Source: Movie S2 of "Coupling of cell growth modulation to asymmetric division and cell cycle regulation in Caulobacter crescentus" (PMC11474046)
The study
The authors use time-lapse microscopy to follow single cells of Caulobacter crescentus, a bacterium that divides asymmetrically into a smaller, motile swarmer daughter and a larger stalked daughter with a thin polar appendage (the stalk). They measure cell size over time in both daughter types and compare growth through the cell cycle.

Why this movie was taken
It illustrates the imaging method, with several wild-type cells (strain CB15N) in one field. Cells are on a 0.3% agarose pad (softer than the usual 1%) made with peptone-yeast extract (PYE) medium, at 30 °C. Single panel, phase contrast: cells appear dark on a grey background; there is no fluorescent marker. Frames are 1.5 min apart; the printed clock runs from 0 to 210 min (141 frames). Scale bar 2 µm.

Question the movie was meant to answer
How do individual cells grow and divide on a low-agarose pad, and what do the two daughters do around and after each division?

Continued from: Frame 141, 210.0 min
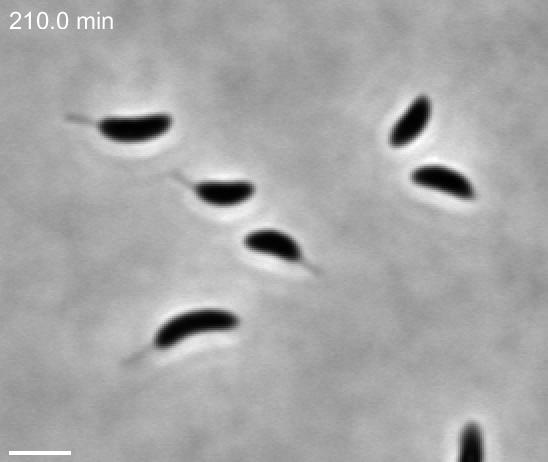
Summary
*Caulobacter* turns one stalked cell into two unlike daughters: a stalked cell that can begin its next cycle promptly, and a motile swarmer that must first differentiate. The two founders constricted and separated at 37.5–39.0 and 57.0–58.5 min. Both stalked daughters stayed nearly in place and elongated, while both swarmers alternated between sudden moves, one of nearly 10 µm within 90 s, and pauses. The swarmers then settled and built stalks, visible by about 91.5 and 105–109.5 min, and developed waists by 163.5 min.

The younger family's stalked daughter divided first (166.5–168.0 min), then the older family's (183.0–184.5 min). The former swarmers followed at 195.0–196.5 and 207.0–208.5 min, completing the motile-to-stalked cycle in view. From other work, CtrA loss permits replication during differentiation, and FtsZ directs the wall synthesis that constricts the cell; phase contrast shows neither. Elongation continued, and sped up, through constriction, so midcell and septal synthesis probably add length. The final break is usually quick, and one or both of flagellar thrust and diffusion then carry the swarmer away.

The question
The movie answers this partly. Its account of division and fate is clear: cells elongate, constrict and separate, stalked daughters remain (57.0–58.5, 166.5–168.0 min), and swarmers move, build stalks (82.5–109.5 min) and later divide (195.0–208.5 min). Stalked daughters took 108–111 and 144–147 min, their swarmer siblings 149–152 and 156–159 min, so swarmers were slower in both pairs. Growth also differs: between about 27 and 70 min after birth the stalked daughters lengthened at 13–14 nm/min and the swarmers at only 6–8 nm/min, and all four sped up to roughly 17–22 nm/min around or after waist formation. Stalked daughters showed no obvious growth pause after division. The exact growth law is not settled: there are only four complete cycles, tilting distorts early swarmer length, and 90 s changes are below measurement error. The soft pad permits separation, but its effect is untested without a 1% pad.

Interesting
First, swarmers elongate slowly at first in both families, even relative to their size (about 0.3–0.4% per min against 0.5–0.6% in their siblings). The slow phase continues after the stalk appears and ends as the waist forms, so the faster phase tracks midcell growth more closely than stalk building. In other work, swarmers of this species elongate by dispersed synthesis before switching to midcell (PMC12130487), and the midcell phase needs FtsZ (PMC8429850). The slow phase is well supported here; its link to the site of synthesis is a guess. Many volume-calibrated traces with fluorescent D-amino acid labelling would test it.

Second, the older stalked daughter kept a thin bridge for about 47 min, against about 11 min for its mother, while both halves grew. The bridge went on thinning for most of that time, then persisted about 20 min beyond the thinness at which both founder pairs broke, so both late constriction and final cleavage were slow. The delay is clear, its cause uncertain. Loss of the division protein FtsE leaves cells joined by thin connections (PMC5607218), so cleavage can lag. A membrane dye, photobleaching of cytoplasmic GFP, and mutants in envelope-cleaving enzymes would separate sealing from cleavage.

Third, swarmers pause well before stalks appear, so stillness alone does not mark differentiation. Pili, pad confinement or intermittent flagellar rotation could explain this. The pauses are certain, the mechanism is a guess. Fast imaging of pilus-less and motor-less mutants with labelled flagella would distinguish them.

